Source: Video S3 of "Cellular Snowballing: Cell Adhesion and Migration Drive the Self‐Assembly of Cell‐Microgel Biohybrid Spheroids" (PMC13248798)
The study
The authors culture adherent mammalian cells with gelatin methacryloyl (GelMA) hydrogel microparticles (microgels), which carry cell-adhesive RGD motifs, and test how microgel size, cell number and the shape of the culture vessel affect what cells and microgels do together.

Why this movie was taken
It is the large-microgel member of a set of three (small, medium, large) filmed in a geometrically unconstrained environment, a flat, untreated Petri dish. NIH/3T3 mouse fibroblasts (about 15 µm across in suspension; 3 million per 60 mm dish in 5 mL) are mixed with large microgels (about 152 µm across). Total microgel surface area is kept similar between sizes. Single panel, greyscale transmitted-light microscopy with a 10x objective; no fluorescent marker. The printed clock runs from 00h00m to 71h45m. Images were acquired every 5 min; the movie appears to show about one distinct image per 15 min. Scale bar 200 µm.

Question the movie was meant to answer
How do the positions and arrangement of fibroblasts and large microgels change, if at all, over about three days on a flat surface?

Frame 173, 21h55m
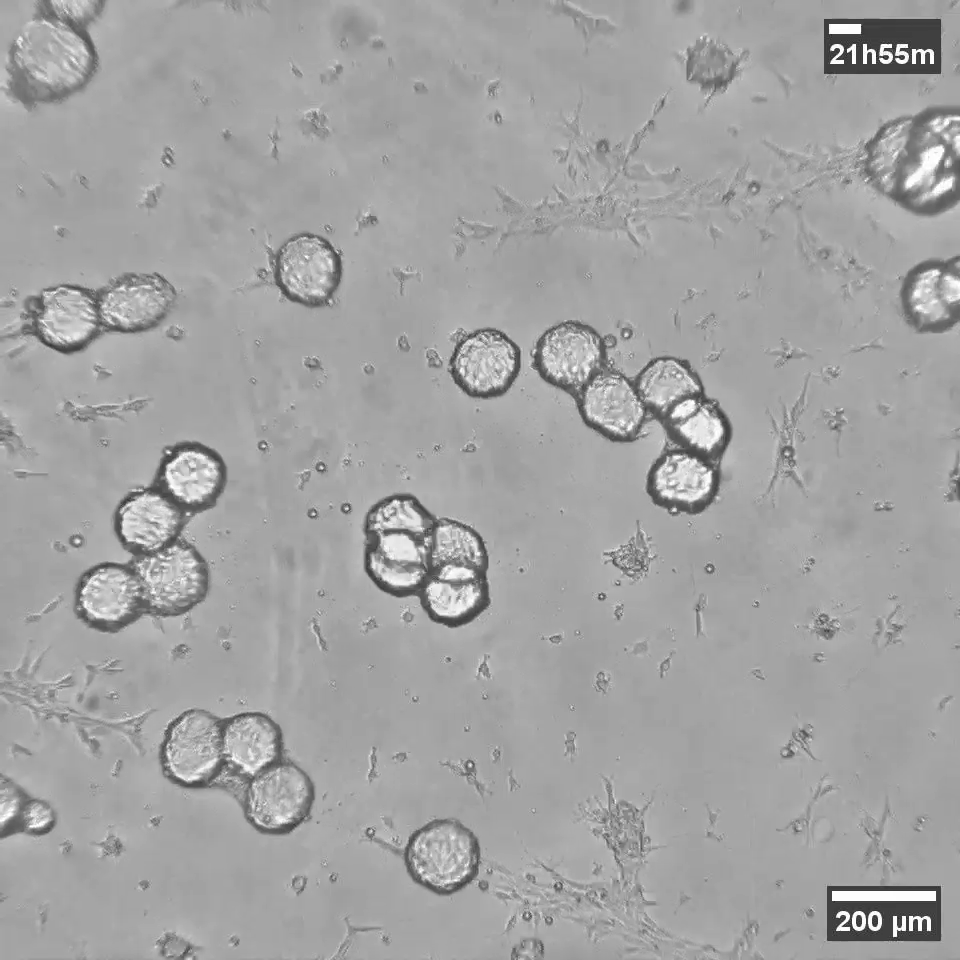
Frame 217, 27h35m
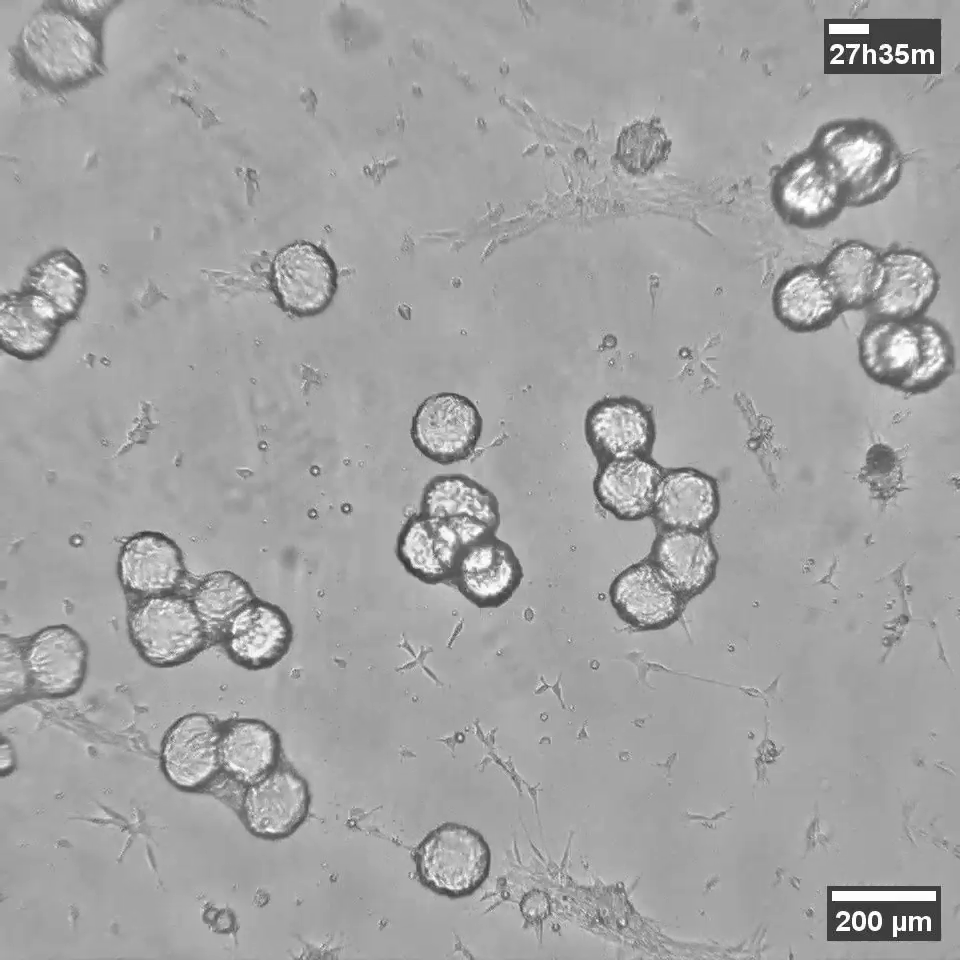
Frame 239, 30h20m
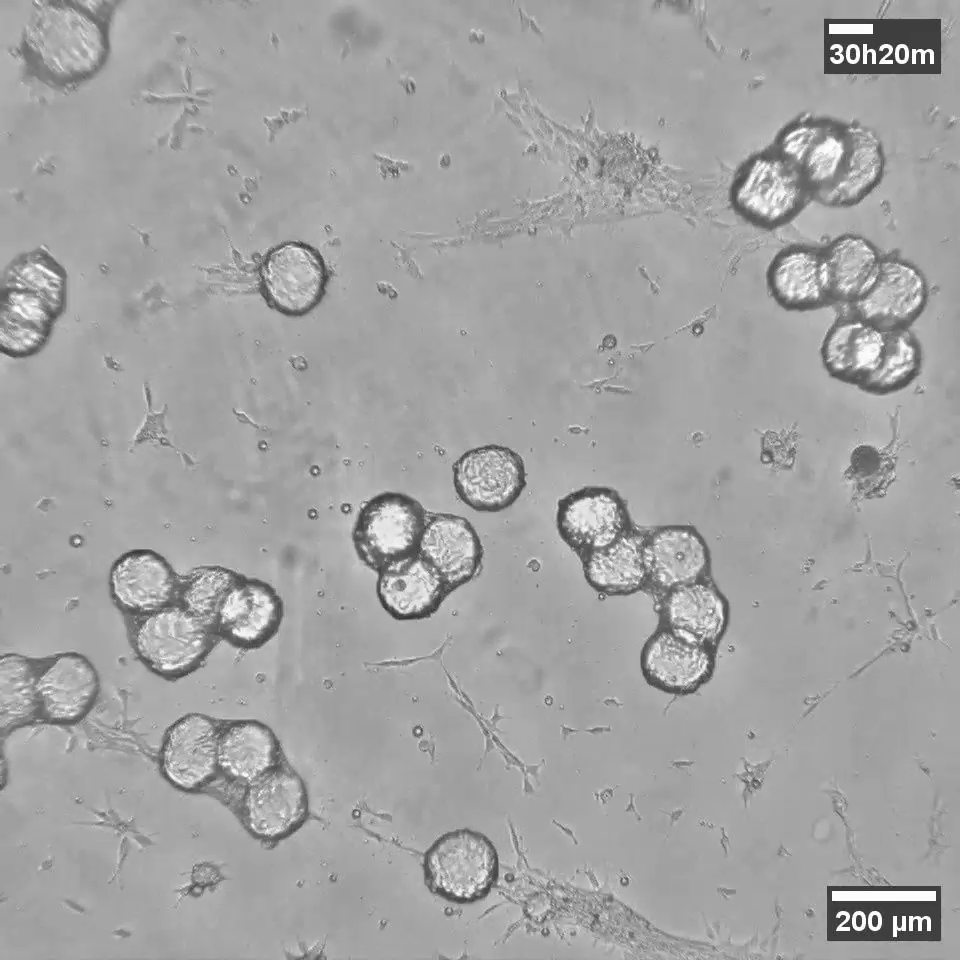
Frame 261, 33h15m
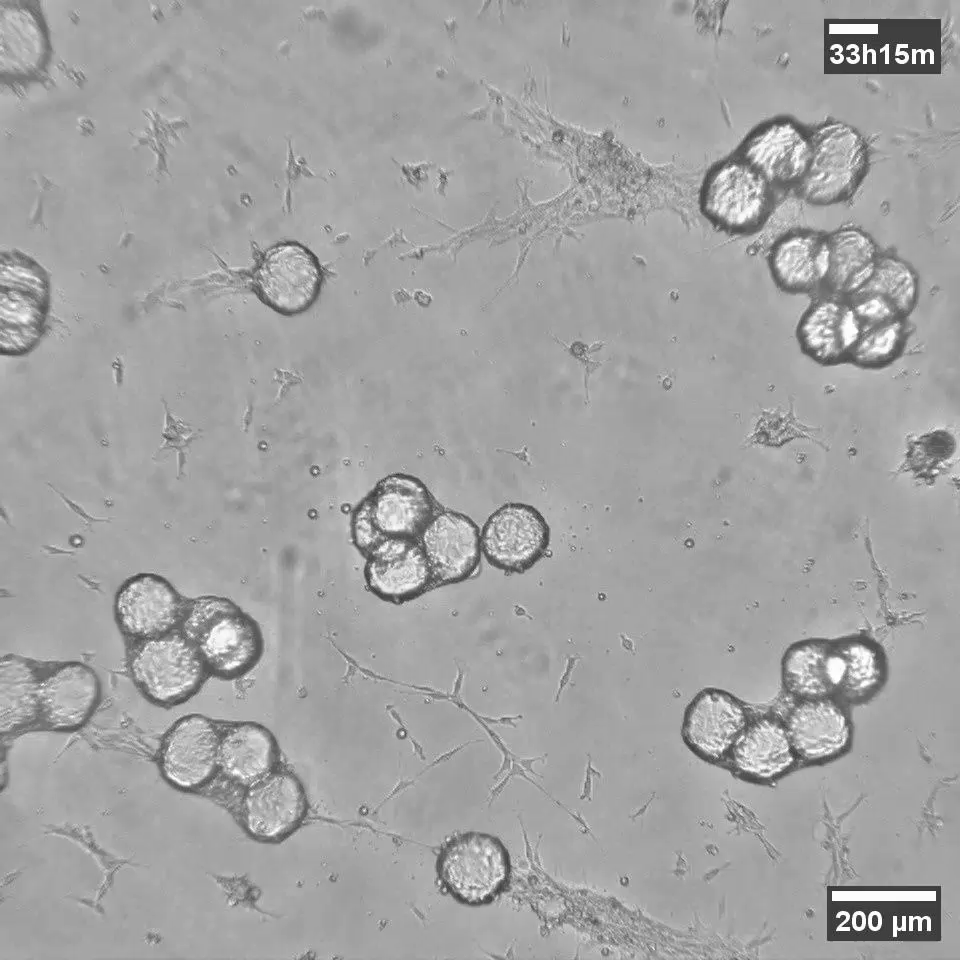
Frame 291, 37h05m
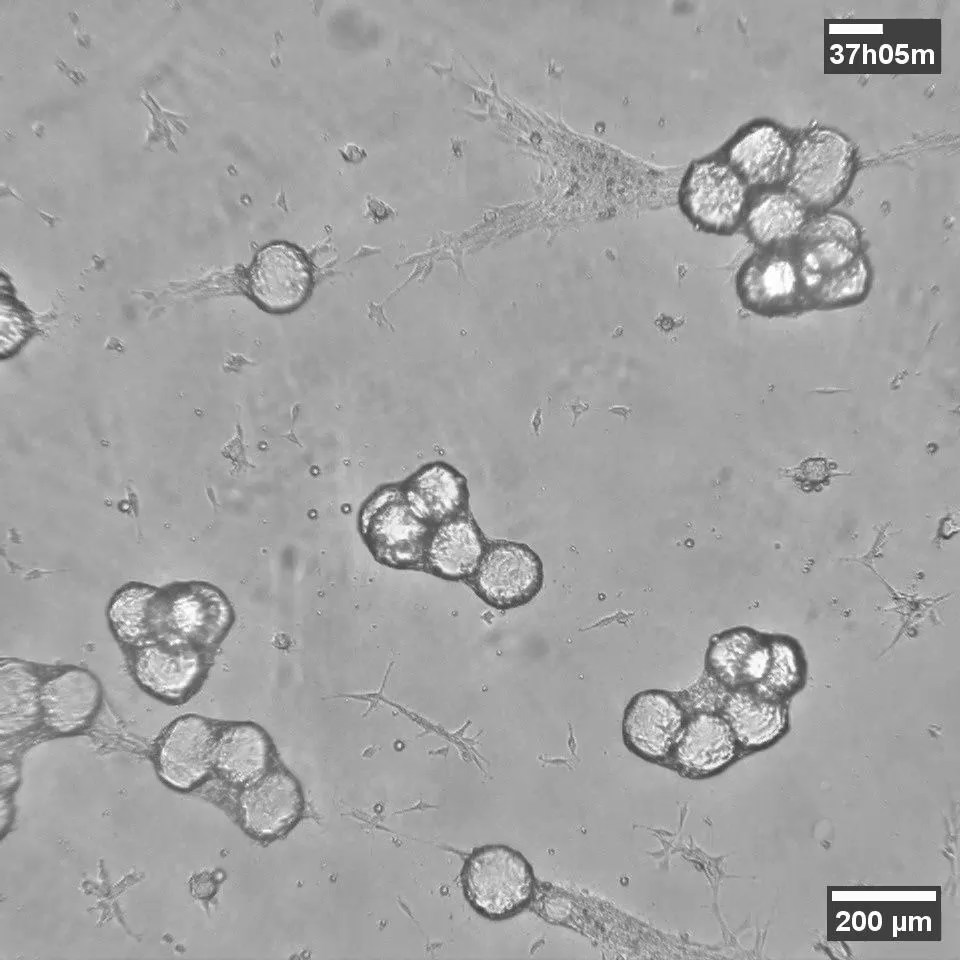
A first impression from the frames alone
Two five-microgel assemblies with different histories converge on the same four-lobed plan with overlapping members above or between. Seen: the right-hand group begins as an open arc of five (about 21h55m). It folds to a diamond with a stacked centre by 58h55m and remains a rounded square with that centre at 71h45m. The central group forms differently: four fold up early and a fifth is captured around 33-37h. It also shows four clear lobes with an overlapping bright region by 68h50m. The left group of four becomes a triangle with one stacked member, like a tetrahedron. Known: sticky hard spheres free in solution usually maximise contacts, so five favour a triangular bipyramid over a square pyramid. Inference: contractile cell webs plus a supporting floor may select square-pyramid-like packings that depend on member number, not on assembly route. A cell-made packing rule would be new here and useful for design.

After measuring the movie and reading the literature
Two five-bead clusters end with four-cornered outlines
Both five-bead clusters that could be followed in this movie end four-lobed; one clearly looks like a square pyramid rather than the tightest packing of five balls, the other only probably and only for the last five hours, so a packing rule is not shown.

Fibroblasts bind gelatin beads and pull them into clusters. Do five beads, gathered by different routes, end in one shape, unlike the tightest packing of five balls? The cause was not tested, and no depth data exist. What can be tested is the final outline of two clusters.

Both (2 of 2 in this movie) end four-lobed. The right-hand one is a chain of five that closes over about a day: its aspect ratio falls from 2.03 to 1.10 between 31.5 and 59 h and reaches 1.03. Four bright lenses ring a central member. The central cluster is three-lobed from about 55 to 66 h, then tips or rearranges, and is four-lobed only for the last 4-5 h, with its overlaps along one side. The group of four fits a tetrahedron.

The histories differ less than stated. The right cluster was a partly stacked four that took a fifth and then opened into the arc. Both are 'four plus one'.

Projection only shortens distances, and in a touching triangular bipyramid just one pair is apart. Contact here is about 60 px. The right cluster has two separations near 85 px. No synthetic bipyramid out of 200 reached 82 px on the second one. Its outline prefers the square pyramid by 0.050-0.055, beyond all 24 controls (maximum 0.022). The central cluster ends at 79 and 72 px; 2 of 200 bipyramids reach 71. Its fit preference, 0.022-0.026, is at the edge of the controls. Earlier it was neutral or leaned to the bipyramid. So the square pyramid is well supported in one cluster and probable in the other.

My reading is inference: traction folds an adhesive chain until four beads ring a fifth, and webs, friction or soft beads stop the last closure. The paper describes kinetic arrest and reorganisation by suspended cells. Figures 1-3, S6, S7 and S9-S12 show no packing analysis.

The square pyramid is a known minor isomer of five-particle colloid clusters, and four giving a tetrahedron is usual. A related theory gives a sphere above a square when interactions are not pairwise. What is left as new is a cell-assembled example, undescribed in my limited searches.

A rule set by member number is not shown: two clusters, one movie, one view, and no countable five-member cluster in the three other movies opened. Three-dimensional imaging of many clusters would decide it.

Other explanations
1. Chance agreement of two clusters, no rule. FOR: n=2 from one movie, both 'four plus one', one four-lobed for only 4-5 h. AGAINST: both end measures point the same way. About 85% that no rule is established or exists as stated; compatible with the best explanation.
2. Triangular bipyramid seen from a four-lobed angle. FOR: that view exists, and harsher controls reach +0.022 in the fit and 72.2 px in width, close to the central values. AGAINST: right values exceed all controls. About 3% right, 30% central.
3. Floor or gravity selects the square pyramid. FOR: base-down it has the lower centre of mass (0.14 against 0.27 diameters, my geometry). AGAINST: the central cluster's best square-pyramid pose is tilted about 36 degrees. The right fit also gives 35 degrees but puts the apex off the visible lenses, so tilt is unreliable. Untested; about 25%.
4. A hidden sixth member. FOR: no depth information. AGAINST: members can be counted in open views (right f193-f249; central f261-f321). About 5%.
5. The central cluster changed packing at 66-68 h rather than just pose. FOR: the width and fit measures both shift. AGAINST: a tilted square pyramid fits f511 and f529 equally well. Cannot tell.

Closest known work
PMC5506900 (opened, passages) is nearest: simulated one-patch colloids in drying droplets. Four give a tetrahedron; five give mostly a triangular bipyramid (9 bonds) and a minor square-pyramid isomer (8 bonds), which it says is also seen in experiments. Same: both candidate shapes and the tetrahedron. Differs: drying droplet, no cells, large numbers. Left as new: one well-supported and one probable square-pyramid-like five-bead cluster assembled by fibroblasts.
PMC11009619 (opened, passages): maximum-contact clusters are the ground states for short-range attraction; non-pairwise terms give other five-sphere shapes, including one sphere above a square. Theory, no cells.
PMC13248798 (source, opened): same movie, no packing analysis found.
PMC7023411 (not opened, abstract only): two-dimensional clusters have several isomers.
Searches for cell-driven bead or microgel clusters returned no small-number packing paper; they cover titles and abstracts in open PubMed Central only.

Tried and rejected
Free-radius outline fits hit their bound, so the radius was fixed from single microgels. The first calibration looked cleaner (bipyramids up to +0.003) than the harsher repeat (up to +0.022), and I now rely on the repeat. The square-pyramid half of the width calibration crashed at first and was rerun. In the repeat, one of 10 true square pyramids scored -0.014, so a negative score does not exclude that shape. Later fits place the right apex off the visible lenses, so pose and tilt are not used as evidence. Tethered or touching singles (91.9 and 94.9 px) are outliers; the median is used. Dimer detections repeat the same objects and may include close non-touching pairs. The 200 width draws assume scatter and notch filling that I chose. S2 clusters could not be counted.

